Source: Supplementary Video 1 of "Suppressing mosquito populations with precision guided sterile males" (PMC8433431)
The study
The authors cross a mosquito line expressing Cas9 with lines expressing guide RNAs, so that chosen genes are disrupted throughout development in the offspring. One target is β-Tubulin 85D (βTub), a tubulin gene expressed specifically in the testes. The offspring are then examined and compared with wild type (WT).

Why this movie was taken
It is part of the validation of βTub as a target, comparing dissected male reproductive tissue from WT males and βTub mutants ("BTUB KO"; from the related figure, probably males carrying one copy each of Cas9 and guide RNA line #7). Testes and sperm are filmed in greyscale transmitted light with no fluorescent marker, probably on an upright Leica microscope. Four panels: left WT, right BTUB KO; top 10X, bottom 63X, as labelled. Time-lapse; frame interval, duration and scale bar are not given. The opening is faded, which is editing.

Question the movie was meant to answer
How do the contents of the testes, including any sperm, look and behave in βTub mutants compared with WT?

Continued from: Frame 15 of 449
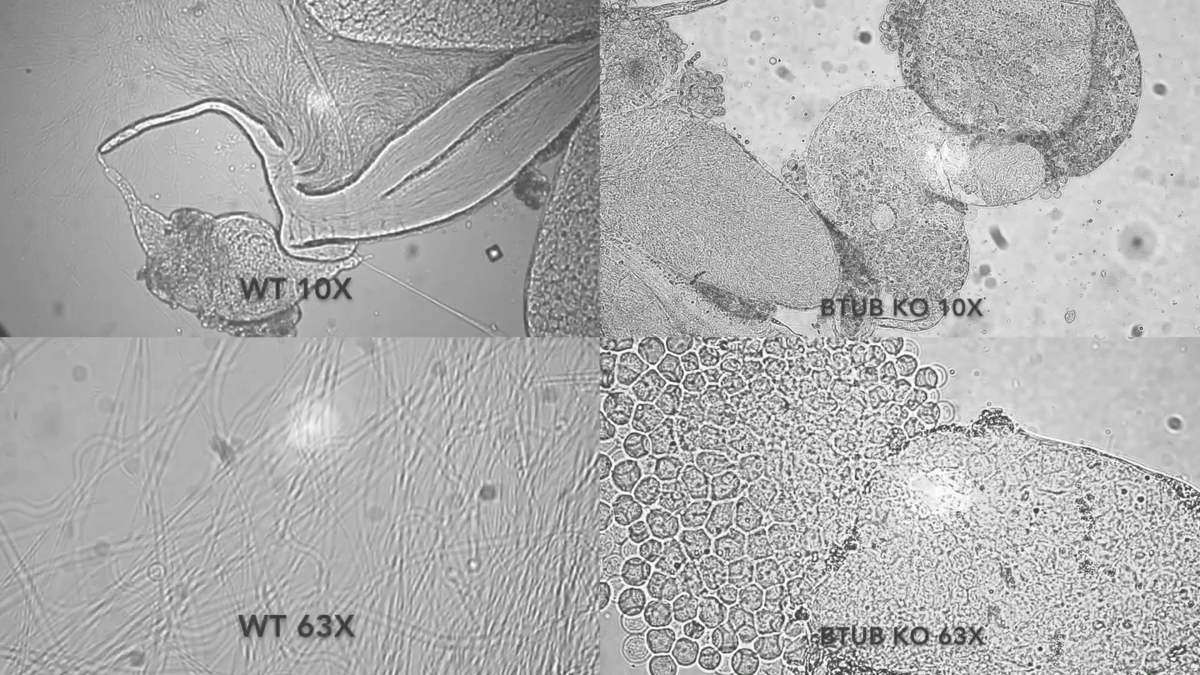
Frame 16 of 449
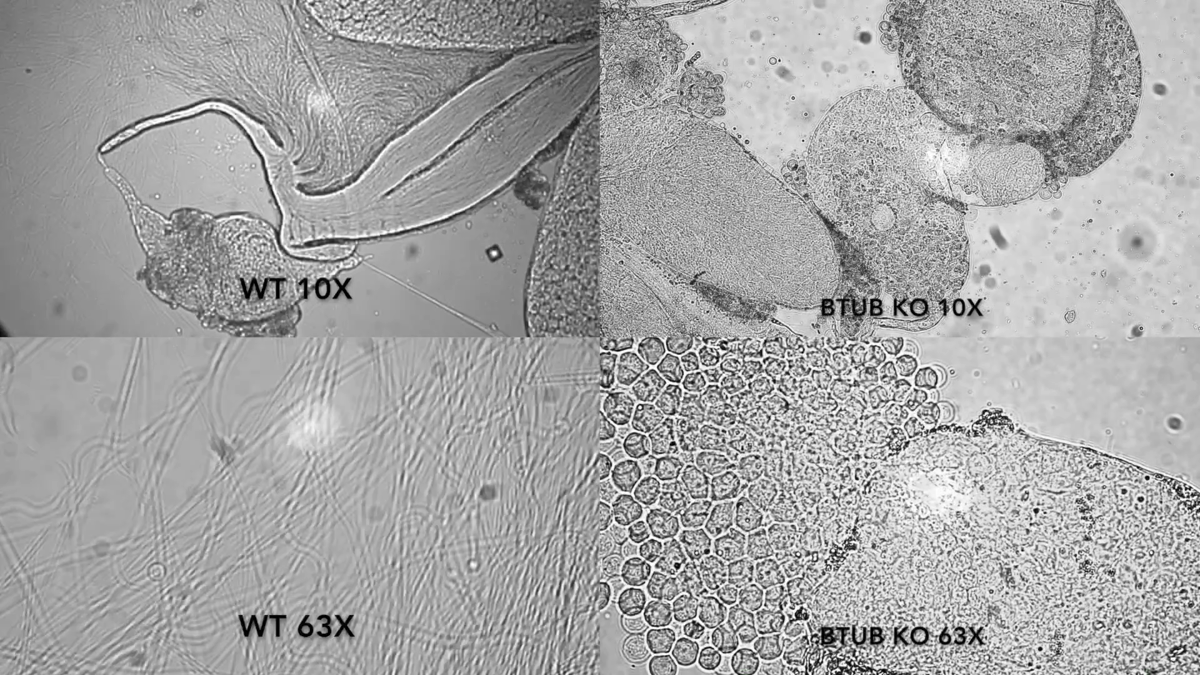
The WT sperm have rearranged more clearly than at any step so far. At 63X, loose tails on the left and low in the field curve and cross differently, while the dense bundles hold their general course. Uneven change of this kind fits flagella bending where neighbours leave them room better than a shared drift. No tail carries a traceable wave, so beating is probable rather than shown.

The mutant tissue did not visibly change. The round germ cells keep their contacts and smooth rims, and a few small round bodies clinging beside one lobe at 10X also stay put. Even small particles in the open medium around the mutant tissue hold their places, so there is little flow there, or the step is too short or the particles too firmly stuck to show it. The cells' stillness is therefore weak evidence about motility, and the stronger evidence for a block before flagella form remains the lack of recognisable tails.

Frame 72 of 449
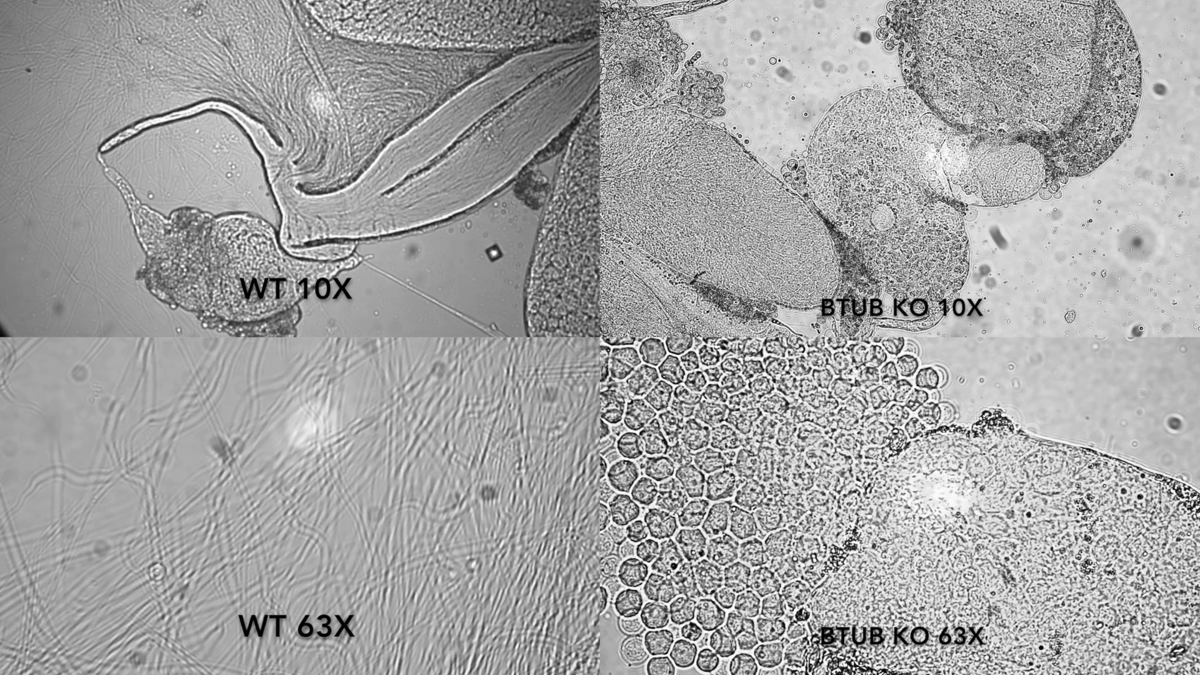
The WT sperm tails have now rearranged well beyond the small steps seen earlier, so motile flagella are the best explanation. At 63X, the loose tails at the left and centre take new, more wavy paths, while the dense bundles keep their overall direction even though the fine lines within them also change. The loose tails do not all move off one way, which argues against steady drift, although no full wave can be followed along one tail.

The mutant's sheathed mass is probably emptying round cells through a breach in its boundary. Round cells next to that part of the boundary fan outward by up to half a cell diameter, while material inside the mass slides toward the same place; cells at the free edge nearby stay put. The flow comes in bursts, and the streaks around frame 64 lie along it, as cells moving quickly would blur. Cells that spread together from one source are being pushed, perhaps by pressure on the dissected organ, not swimming. No tail emerges among them, which favours failure to assemble flagella.

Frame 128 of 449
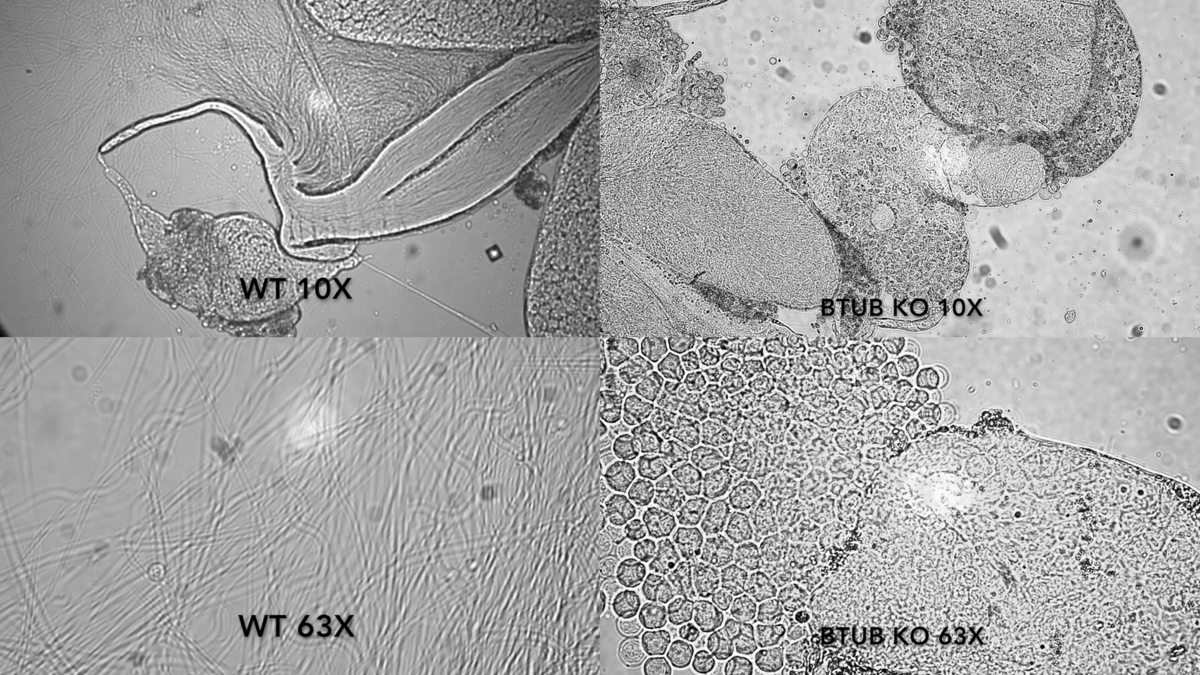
The WT sperm keep bending their tails. At 63X, the wavy tails at the upper left straighten or move to new paths, and crossings through the centre re-form in different places, while the dense bundles on the right keep their general direction. The rearrangement continues without a common drift, so these flagella probably still have working dynein and enough ATP after dissection, although no single wave can be traced. The 10X view has gone back to its opening image, so differences there from the previous frame are not new events in the tissue.

The mutant's round cells keep streaming away from the breach in the sheathed mass, again in bursts and by up to about half a cell diameter, while those at the free edge hold their contacts. Small particles in the medium only jiggle or drift. Fresh cells from inside the organ have now entered the view without a single recognisable tail, which makes missed sperm less likely and still favours failure to build flagella over paralysis of finished ones.

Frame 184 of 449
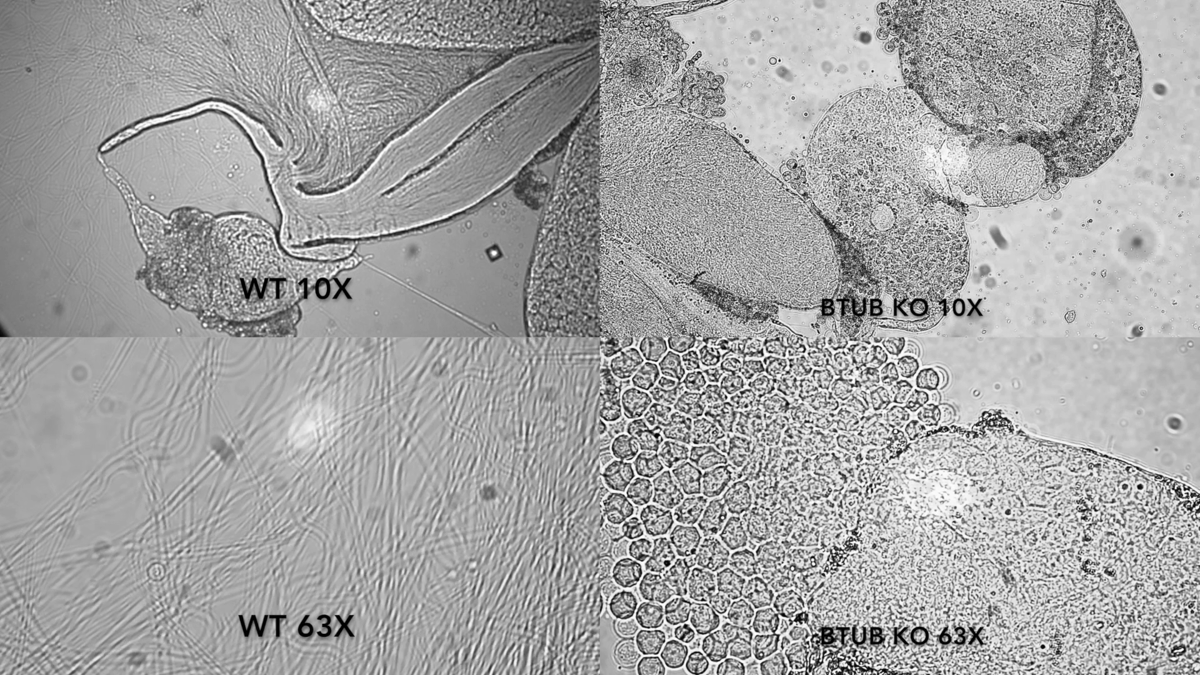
The WT sperm are still bending their tails. At 63X, loose tails on the left and through the centre take new, sinuous paths and cross at different places, with no sign of all moving off together, while the dense bundles keep their general course. Sustained rearrangement fits flagella with working dynein and remaining ATP, although I still can't trace a wave along one tail. The 10X view only replays images already seen, so it adds nothing about the tube or the sperm mass.

In the mutant, the sheathed mass goes on releasing round cells. Cells beyond the breach move outward and spread, some by nearly half a cell diameter, and the outermost slide slowly away, while cells at the opposite free edge hold their places. They keep much the same neighbours as they go, as a soft sheet pushed from behind would, and have no visible motile structure. No tails emerge, so failure to assemble flagella remains the better explanation than paralysis.

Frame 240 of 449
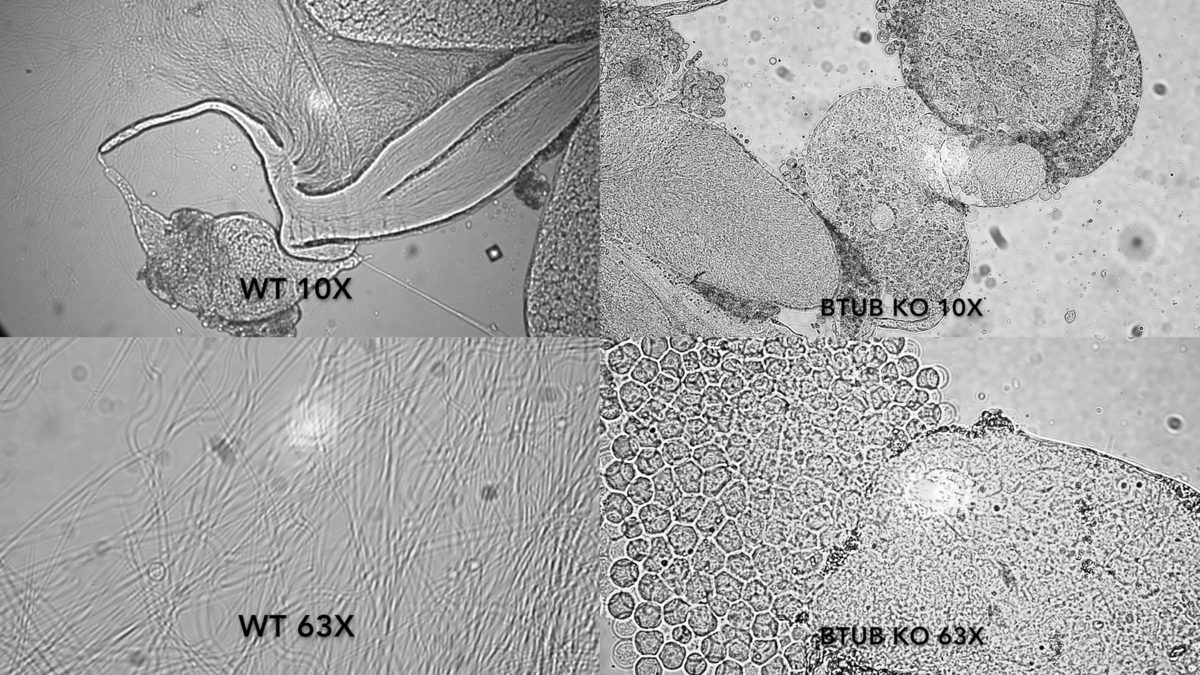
The WT sperm are still beating, with no sign of tiring. At 63X, loose tails at the upper left now run in tighter sinuous curves and crossings through the centre re-form, while the dense bundles keep their general course. That persistence suggests ATP still reaches the axonemal dyneins after dissection. The 10X view has returned to its opening image once more, so the cross-ridges near the tube's bend look as they did then and are no evidence that the wall contracts. They may simply mark the muscle coat that surrounds the seminal vesicles in this species [PMC12217529].

The mutant's outflow is slowing. Round cells beyond the breach shift outward by about a third of a cell diameter at most, and material inside the sheathed mass still creeps toward it, while cells at the free edge hold their contacts. Falling pressure as the organ empties could explain this. No tail appears, so failure to assemble flagella remains the better explanation, with the stage of arrest unresolved.

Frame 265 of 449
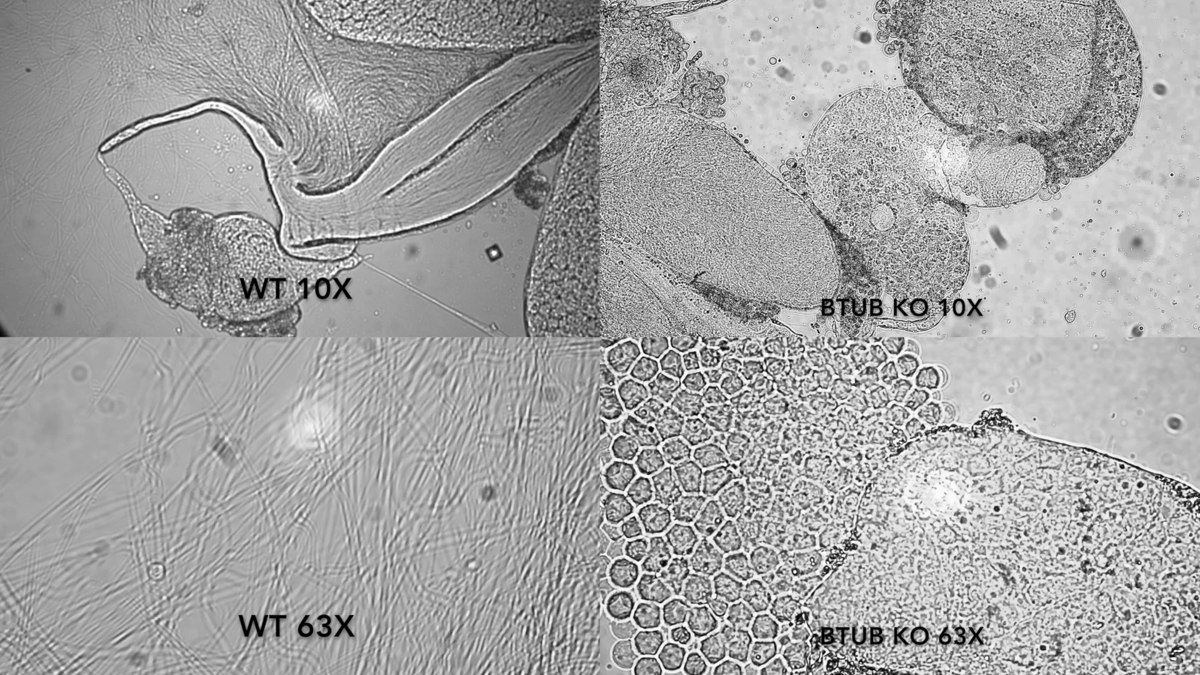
The mutant's outflow of round cells has almost stopped over this interval, with shifts of less than a tenth of a cell diameter. At the very end the round cells, granules and sheath all change sharpness together while the cells keep their neighbours. Separate cells could hardly do that in concert, so a focus change is the better reading. The sheath now shows as a more continuous boundary between the mass and the round cells. Short, wavy lines stand out inside the mass, but they are probably cell borders or granular texture, since none is a long, free filament. If the focal plane did move, still finding no tails makes it a little less likely that flagella were simply out of focus.

The WT sperm keep bending. At 63X, loose tails at the upper left and through the centre take new curves and crossings while the dense bundles hold their course, so their axonemes probably still have ATP. The 10X view is replaying earlier images and shows nothing new.

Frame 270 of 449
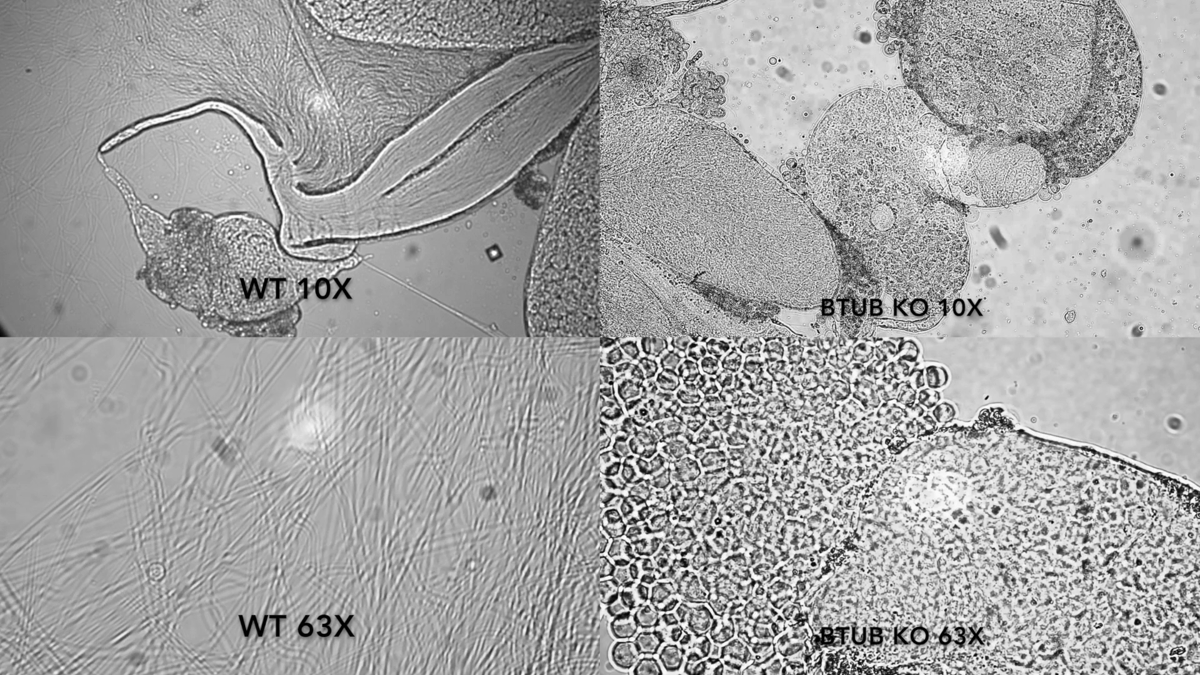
The mutant germ cells seem to lie in more than one layer, and no layer seen so far holds a recognisable sperm tail. The round cells, granules and sheath at 63X all change together in two further abrupt steps, at frames 266 and 270, so the focal plane is being moved; that now outweighs compression, and the cells themselves are not acting. In the new plane the outlines partly overlap, and the pale rims on the edge cells become firm arcs crossed by a second contour. They are therefore probably overlapping cells at another depth, making membrane blebs less likely. The wormlike texture inside the large mass is probably defocused granules, not filaments. A second plane of rounded cells without flagella supports a block before tail assembly, though it still doesn't show whether meiosis failed first.

In the WT, loose tails at the upper left and centre shift their curves slightly while bundles hold course, as expected of continued beating.

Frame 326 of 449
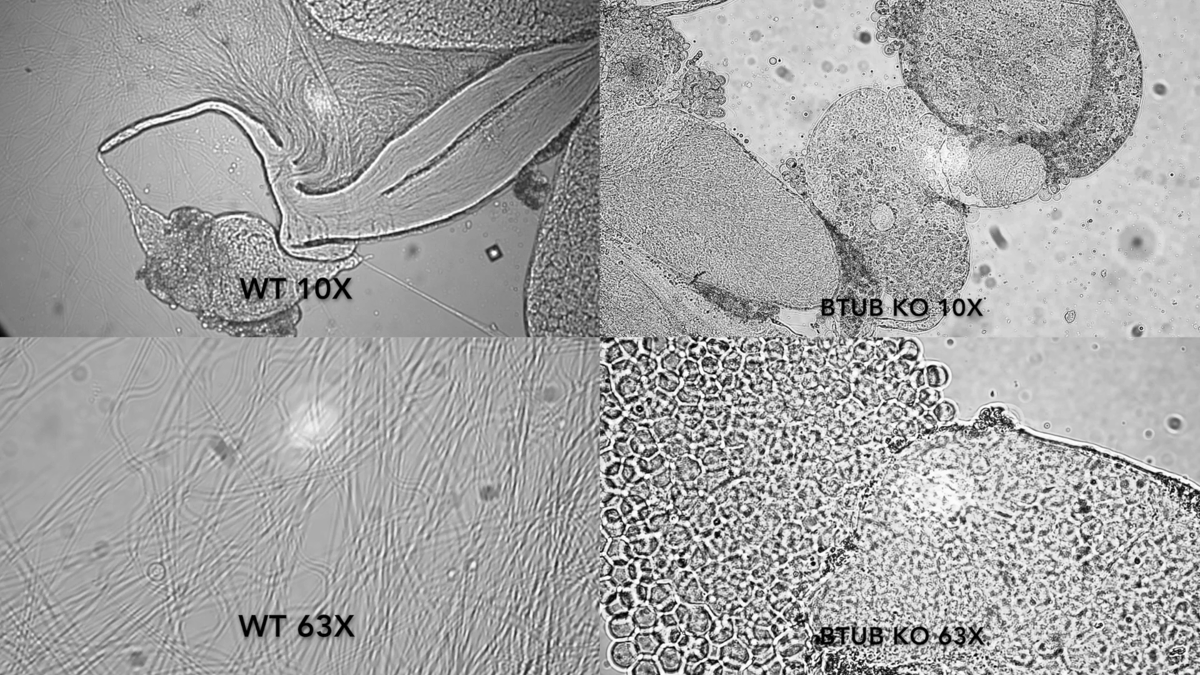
The WT sperm are still beating, and their tails now bend more deeply where they have room. At 63X, loose tails along the upper left swing into broad, sinuous curves and others bend through the centre, while the packed bundles keep their general course. Neighbouring tails curve in different ways, which fits dynein-driven bending better than shared flow. The nested swirl of strands at 10X belongs to a replayed image, so it is no sign of late reorganisation.

In the mutant, the sheathed mass still pushes material toward its breach. Texture inside it slides that way, with a burst around frame 307, and round cells outside shift by at most about a fifth of a cell diameter, while cells at the free edge keep their neighbours. This is flow of cell contents or whole cells, so the shifting texture is not just compression. No lasting filament forms in it. The contrast still favours failure to build flagella, with the stage of arrest unresolved.

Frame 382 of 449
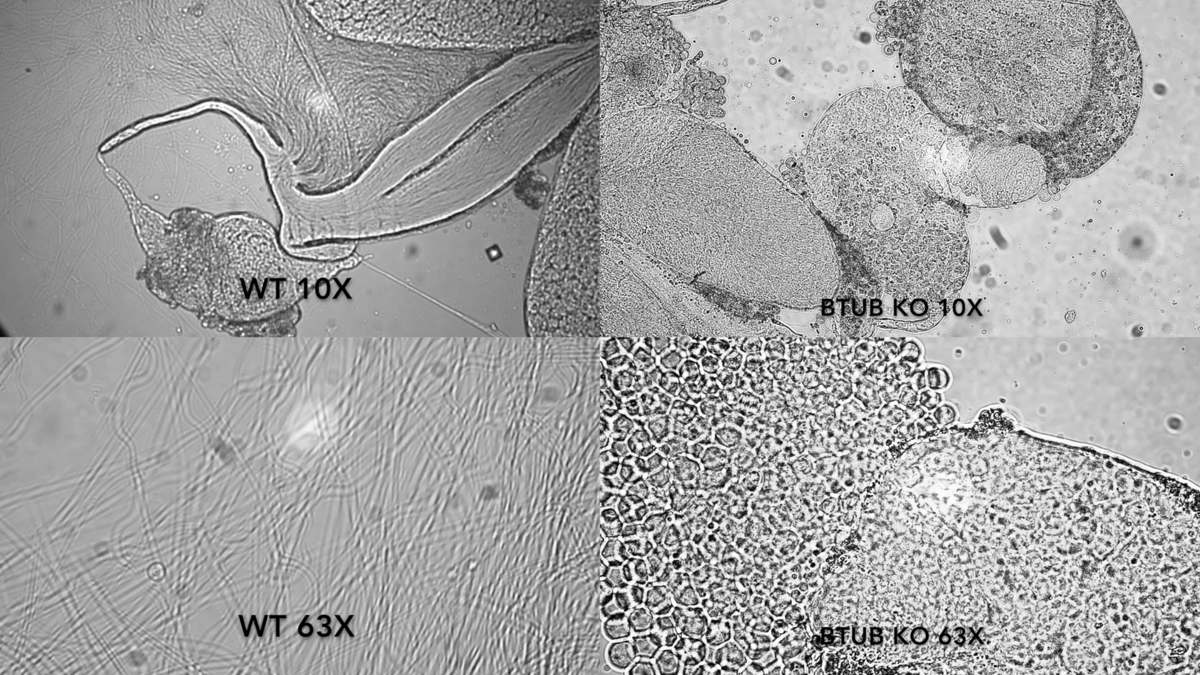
The mutant's sheathed mass has released its strongest burst of round cells yet, at about frames 333 to 350. Cells beyond the breach fan outward by up to half a cell diameter or a little more, material inside the mass rushes toward the same place, and even the free edge moves slightly. The streaks seen then converge on the breach from both sides, as fast-moving cells would blur, and resolve into round cells and granules when the flow slows. Pressure on the dissected organ or a contraction of its wall could drive such a burst. Although cells from inside the organ were swept out, none carries a recognisable tail, which strengthens the case for failure to build flagella.

The WT sperm keep beating, and their bends don't last: at 63X earlier curves through the centre and along the upper left have given way to other sinuous paths. Tails that form and lose bends at different places while the packed bundles hold course are being actively bent, not merely set into curved shapes. The 10X view is a replay and adds nothing.

